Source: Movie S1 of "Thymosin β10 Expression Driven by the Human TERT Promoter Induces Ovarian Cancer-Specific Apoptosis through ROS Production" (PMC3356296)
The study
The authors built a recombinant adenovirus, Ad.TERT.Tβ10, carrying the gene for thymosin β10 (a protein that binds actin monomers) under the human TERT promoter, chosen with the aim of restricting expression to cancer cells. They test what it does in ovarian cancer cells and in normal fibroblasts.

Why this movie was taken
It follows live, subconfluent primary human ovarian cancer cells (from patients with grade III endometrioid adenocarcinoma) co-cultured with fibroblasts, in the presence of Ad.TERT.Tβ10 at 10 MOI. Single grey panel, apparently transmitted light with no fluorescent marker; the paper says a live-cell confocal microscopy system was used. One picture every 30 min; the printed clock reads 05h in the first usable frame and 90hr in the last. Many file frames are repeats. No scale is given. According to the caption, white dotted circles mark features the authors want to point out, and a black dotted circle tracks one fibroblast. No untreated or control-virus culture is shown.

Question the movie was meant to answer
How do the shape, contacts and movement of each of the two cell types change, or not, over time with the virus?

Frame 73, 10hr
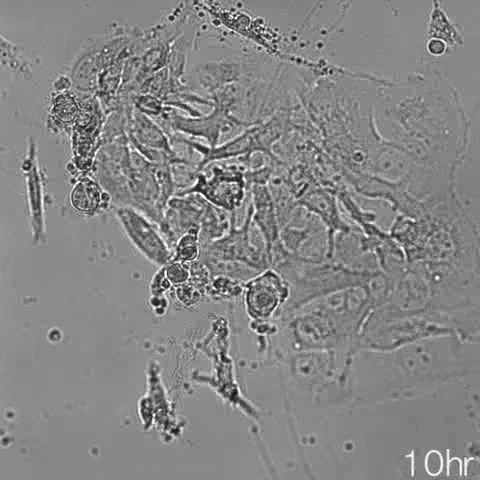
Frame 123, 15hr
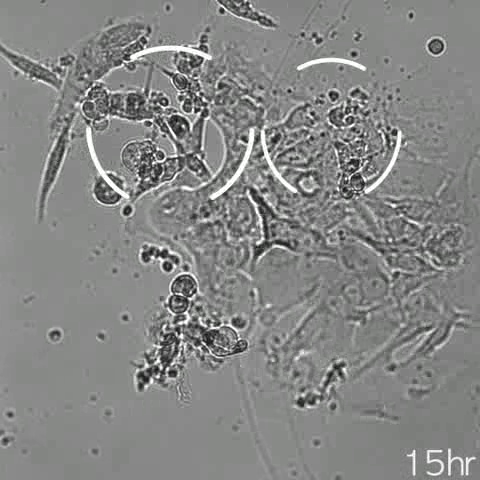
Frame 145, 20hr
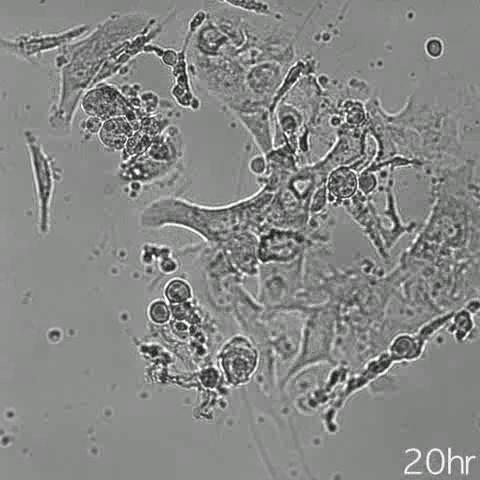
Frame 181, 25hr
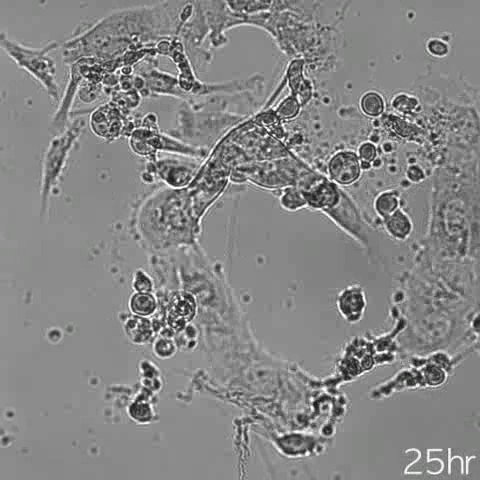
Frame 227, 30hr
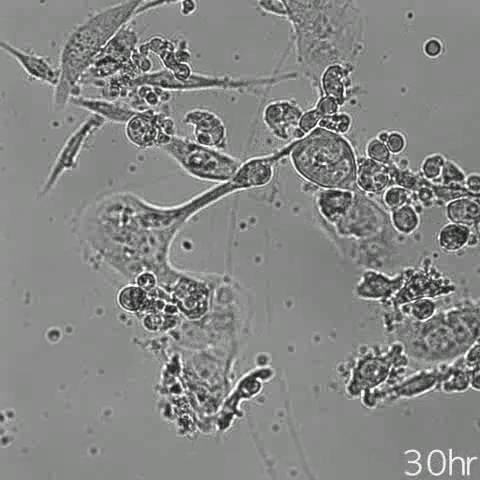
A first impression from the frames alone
The sheet fails by opening smooth round holes, like dewetting, as well as by retreat from its edge. Seen: a small smooth-rimmed hole in flat cells (frame 111) becomes a large rounded opening crossed by strands (frames 123-133). A second, near-circular opening then forms in the centre (frame 177) between still-joined cells. Rims are concave and smooth, and material gathers into arched bands and compact bodies. Inference: once substrate grip drops below tissue contractility, a cohesive sheet may dewet by opening and widening holes, with still-living cells moved mechanically. Losing adhesion while keeping junctions and myosin would give this pattern; simple loss of all actin structure would not.

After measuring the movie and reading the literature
Smooth holes open in a dying tumour-cell sheet
In one film of virus-treated ovarian cancer cells, a few smooth-edged holes open inside the cell sheet as some cells collapse and others pull back, but one picture every half hour and no control film cannot show whether collapse or tearing under tension opens them.

What cannot be tested comes first. Deciding between cell collapse and sheet dewetting needs minute-scale imaging, junction and death markers, traction or myosin inhibition, and a control-virus film. None exists here. The one statistical test I could run, whether gaps lie beside dead-looking bodies more than chance, came out against my first reading: 63 of 120 patch-detections were that close, no better than random sheet points. The test is crude, but it removes that argument.

The movie follows one island of primary ovarian cancer cells with fibroblasts and a virus carrying thymosin beta10. The openings are real: debris stays fixed, and the paper's Figure 5B prints both large holes, unmarked. I followed four openings, one of them already present in frame 1.

The central hole grows from about 2,000 to 18,000-21,000 square pixels in one 30-minute step and then shows no clear trend. Where a flat cell's textured centre had been, a compact body remains. That looks like collapse in place. But about a quarter of the bared ground is on the side where a living-looking cell mass drew upward, and the bared area appears to exceed one cell. A tear finished between two pictures would look the same.

The upper-left hole shrinks at first. Cells on its left then turn into blebs, and cleared spaces later merge. Its smooth right rim recedes 58 pixels in about 2.5 hours with its cell still flat, so growth is not only by dying rim cells. Of three openings seen to start, two had no dead-looking body on the rim. Collapse during growth was seen in two of four openings.

I therefore favour a mixed failure, collapse of some cells plus recoil of surviving neighbours, at about 50%. Tearing or dewetting as the main process is about 30%, and spindle cells opening gaps about 15%. "Near-circular" was overstated: outlines are irregular as holes grow.

Cause is untested. No untreated or control-virus film exists, and in the 2774 line the control virus alone raised annexin staining (Figure 4B). The paper reports blebbing, shrinkage and loss of cell contacts, not holes.

Contractility-opened holes followed by dewetting are published for smooth-muscle sheets, and active dewetting for RAS-transformed islands. What is left as new is only this setting, in one island, without a demonstrated mechanism. Interest is low.

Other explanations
(a) Tearing or active dewetting under tension as the main process, about 0.3. FOR: smooth rims; openings that start away from dead-looking bodies in 2 of 3; rim recession with a flat rim cell in 1 of 4 openings (hole 1); upper mass retracting as hole 2 opens; bridge thinning over frames 181-263. A rupture completed within 30 min would give hole 2's jump and plateau. AGAINST: hole 1 not monotonic; cells collapse inside or beside 2 of 4 holes; no sustained widening of hole 2. The first reader's refutation rule (growth ONLY by dying rim cells) is not met; the myosin half cannot be tested.
(b) Spindle cells pulling or leaving gaps as they move, about 0.15. FOR: dark spindles border the gaps at frames 97-105 and 163-173, and small gaps between them open and close. AGAINST: identity unmarked, none tracked pulling a rim.
(c) Artefact (drift, focus, splice, display), about 0.03. Debris fixed, picture-to-picture change at frame 177 ordinary, both holes in Fig 5B.
(d) Virus or culture toxicity instead of thymosin beta10: concerns cause, so compatible with all above. An opening is already in frame 1, and in 2774 cells the LacZ control virus alone gave about 37% early and 13% late annexin-positive cells by FACS (read from Fig 4B). No control time-lapse.

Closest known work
Nearest, opened (passages): PMC10008632, smooth-muscle sheets on fibronectin-coated glass open holes by contractility, treated as fracture then active dewetting, in steps of 5-10 min. Same: hole in a cell sheet, curved edge, retraction into bodies. Differs: live contractile cells, no death, velocity fields measured.
Opened (passages): PMC8514103, RAS-transformed islands dewet after adhesion falls and tension rises, blocked by ROCK or myosin II inhibition; whole-island retraction rather than interior holes. PMC13469578, simulation of spontaneous holes favoured by low substrate friction.
Abstract only: PMC7810754, neighbours close over an apoptotic cell. Not opened, seen as references in a check: Douezan & Brochard-Wyart 2012; Pérez-González 2019.
Left as new: only the setting, one uncontrolled movie of primary ovarian cancer cells with a thymosin beta10 virus, where holes and cell collapse occur together. No new mechanism is shown.

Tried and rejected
Claim that every opening is tied to a dead body: dropped, since the chance test gave no association (63 of 120 within 8 px, median null 0.64) and 2 of 3 openings start away from bodies. The test itself is weak (lamella counted as holes, spindle edges as bodies, repeated detections). Template tracking of the upper mass, left blebs and spindle: scores below 0.5, not used. Threshold 5 for hole 2 at frame 173 leaks (11,128 px2), rejected. Whole-field empty-area mask leaks. Automatic flat-cell footprints merged with neighbours, so cell size is by eye only. No growth law fitted. Searches in checks gave no closer match.

